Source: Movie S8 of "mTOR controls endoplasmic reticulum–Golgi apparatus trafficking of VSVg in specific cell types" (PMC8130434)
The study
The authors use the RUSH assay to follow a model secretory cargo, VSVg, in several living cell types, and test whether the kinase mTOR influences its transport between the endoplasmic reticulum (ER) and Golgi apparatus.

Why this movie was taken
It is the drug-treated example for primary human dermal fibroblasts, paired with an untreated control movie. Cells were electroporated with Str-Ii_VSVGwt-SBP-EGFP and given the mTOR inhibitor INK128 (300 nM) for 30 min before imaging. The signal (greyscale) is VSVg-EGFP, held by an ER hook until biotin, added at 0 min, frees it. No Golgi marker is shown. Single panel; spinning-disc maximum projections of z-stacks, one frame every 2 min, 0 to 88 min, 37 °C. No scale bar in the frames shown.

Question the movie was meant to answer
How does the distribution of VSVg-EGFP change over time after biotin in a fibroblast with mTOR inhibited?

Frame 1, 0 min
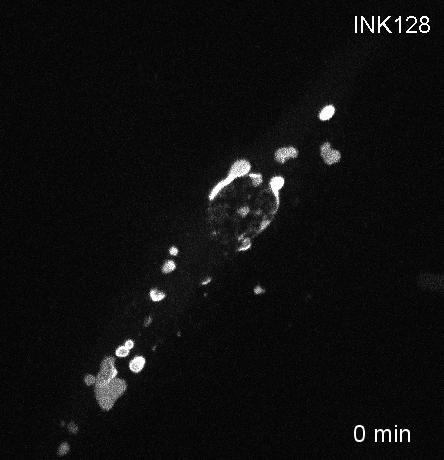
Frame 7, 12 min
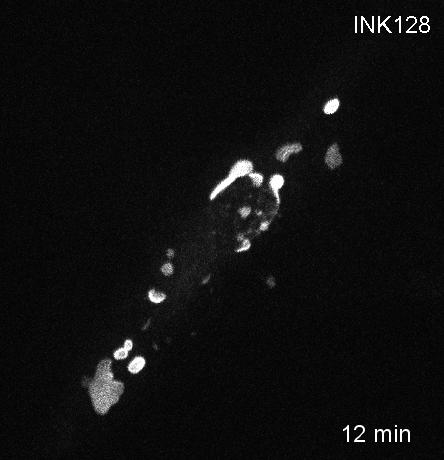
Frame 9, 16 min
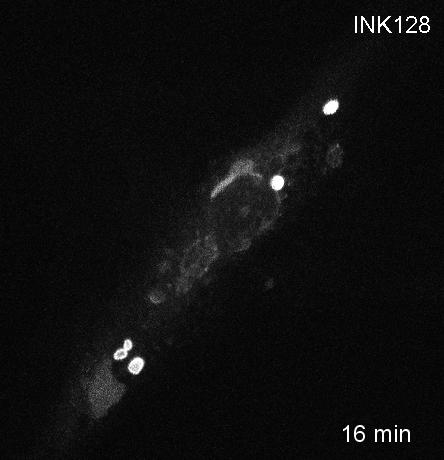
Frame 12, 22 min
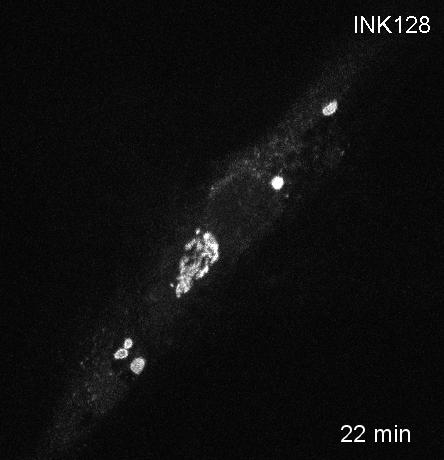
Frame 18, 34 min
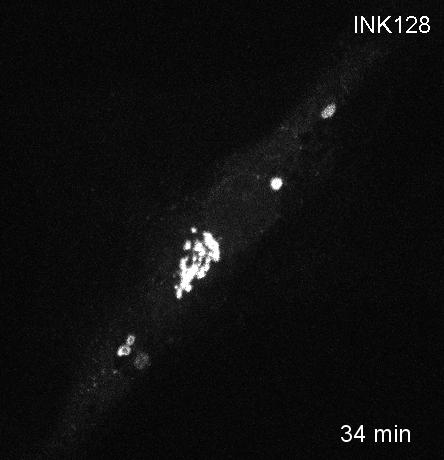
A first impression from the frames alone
Release from the stores, rather than ER-to-Golgi transport, appears to set Golgi timing. Frames: for 12-14 min after biotin most stores stay bright. Most then collapse between 14 and 16 min, the lacy ribbon appears at 16 min, and by 20 min it is sharply filled. The visible passage from collapsed store to Golgi takes only a few minutes, much less than the preceding lag. Inference: Golgi arrival time after biotin mainly reports when cargo comes loose from its stores, which depends on expression, hook ratio and biotin entry. A 2 min offset between treated and untreated cells could therefore be a release difference with no bearing on mTOR and ER exit. Timing each cell from its own store collapse would be a fairer readout.

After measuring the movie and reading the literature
Cargo release delays Golgi filling in two fibroblasts
In both fibroblasts filmed, most of the wait before cargo reaches the Golgi passes while it is still held in bright clumps, so arrival time counted from biotin probably mixes release speed with transport speed; this does not explain the drug result in fibroblasts, and whether it affects the paper's TSC1 results is untested.

The tests that would settle this claim could not be run: it needs many cells timed individually, varied biotin or hook level, and an ER-exit marker. Only two fibroblasts could be measured, and the one coupling test they allow, a constant interval from store loss to Golgi filling, went against tight coupling.

What is seen is this. VSVg starts in bright clumps holding about 72% of signal in the INK128 cell. The clumps stay at full brightness through 12 min, then fall to 62% by 16 min while diffuse cytoplasmic signal doubles and the Golgi begins to fill (10% at 14.7 min). Total signal stays steady, so cargo moves rather than bleaches. The untreated fibroblast repeats the order: 10% store loss at 8.9 min, 10% Golgi filling at 12.7 min. Thus summed store loss comes first in 2 of 2 cells.

The sequence is looser than first described. Only 4 of 12 stores in the drugged cell and 5 of 11 in the control had halved before Golgi onset; some last past 30 min. Filling takes about 12-14 min. The interval differs between cells, the peaks nearly coincide despite a 5 min difference in half-loss, and clipping is enough to reverse which cell is half-filled first. A PC12 cell without large stores also waits about 14 min, so stores are not needed for a lag.

Slow unhooking remains the likeliest cause of much of the lag (about 0.6), leaning on published HeLa work: high-expressing cells release VSVG late, because biotin must occupy most hook sites. It is inferred here; slow ER exit would look similar.

The criticism of the INK128 result does not hold for fibroblasts. Population Golgi curves overlap to about 22 min in 51 and 42 cells, and the authors say arrival was not substantially accelerated; their effect is at the 38 min peak.

The caution may apply to TSC1 loss, where onset itself moves and both example control cells still carry stores at 30-32 min. That is two pictures, and those movies could not be opened. The authors set the structures aside as gone before cargo reached the Golgi, which these two movies only partly bear out. Re-clocking the existing recordings from each cell's store loss, matched for starting brightness, would be a direct first test. This is a new instance of a known limitation of the assay, not a demonstrated error.

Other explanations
1. ER exit is the slow step, and stores empty only as cargo leaves. For: no hook signal or exit marker; emptying cannot by itself tell unbinding from export; many stores outlast Golgi onset. Against: diffuse ER-like signal rises while stores fall, before the Golgi peak (2 of 2 cells). About 0.25.
2. Packed stores themselves cause the lag. Against: untreated PC12 cell without large stores, 10% fill 14.3 and 50% 19.2 min; INK128 PC12 cell 8.8 and 12.7. For: a two-cell field without stores starts at 2.9 min. Cell types differ, so neither is decisive. About 0.1.
3. Drug alters release. Against: population onset curves overlap, and the single drugged cell loses its stores later than the control. One cell each, so weak. About 0.02.
4. Artefact for the main sequence (bleaching, focus, clipping, splicing): total signal and frame differences steady, but clipping blurs half-times. About 0.03.

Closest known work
Nearest: PMC11811055 (RudLOV, EMBO Rep 2024; passages opened). HeLa VSVG RUSH: Golgi peak within 20 min in only 53% of cells; high expressers show longer delay before ER export. Same cargo, assay and idea. 
PMC12708715 (biotin methyl ester, Commun Biol 2025; passages opened): release needs biotin on most hook sites; an ester that enters better gives prompt, uniform release. Same mechanism, HeLa.
PMC12660933 (passages opened): two cargoes released in one cell; not about stores.
PMC10297138, PMC6175952, PMC8430881: search listings only, not opened.
Left as new: per-store and Golgi timing in two human fibroblasts, showing staggered store loss that partly contradicts the authors' sentence, and the untested question this raises for the TSC1 comparisons. The principle is not new.

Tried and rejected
Bleaching or lost cargo as cause of the sequence (total steady in both cells, within about 10%). One-step store collapse (staggered in 2 of 2 cells). Fixed store-to-Golgi interval (differs between the 2 cells). An INK128 onset offset (Fig. 3b overlaps). Large stores as a necessary cause of a lag (2 PC12 cells lag without them). Treating clipped half-times as exact: the less-clipped percentile reverses which fibroblast is half-filled first. Captions are shifted against file contents, so movies were identified by printed label, frame interval and cell shape; a sixth movie was refused.

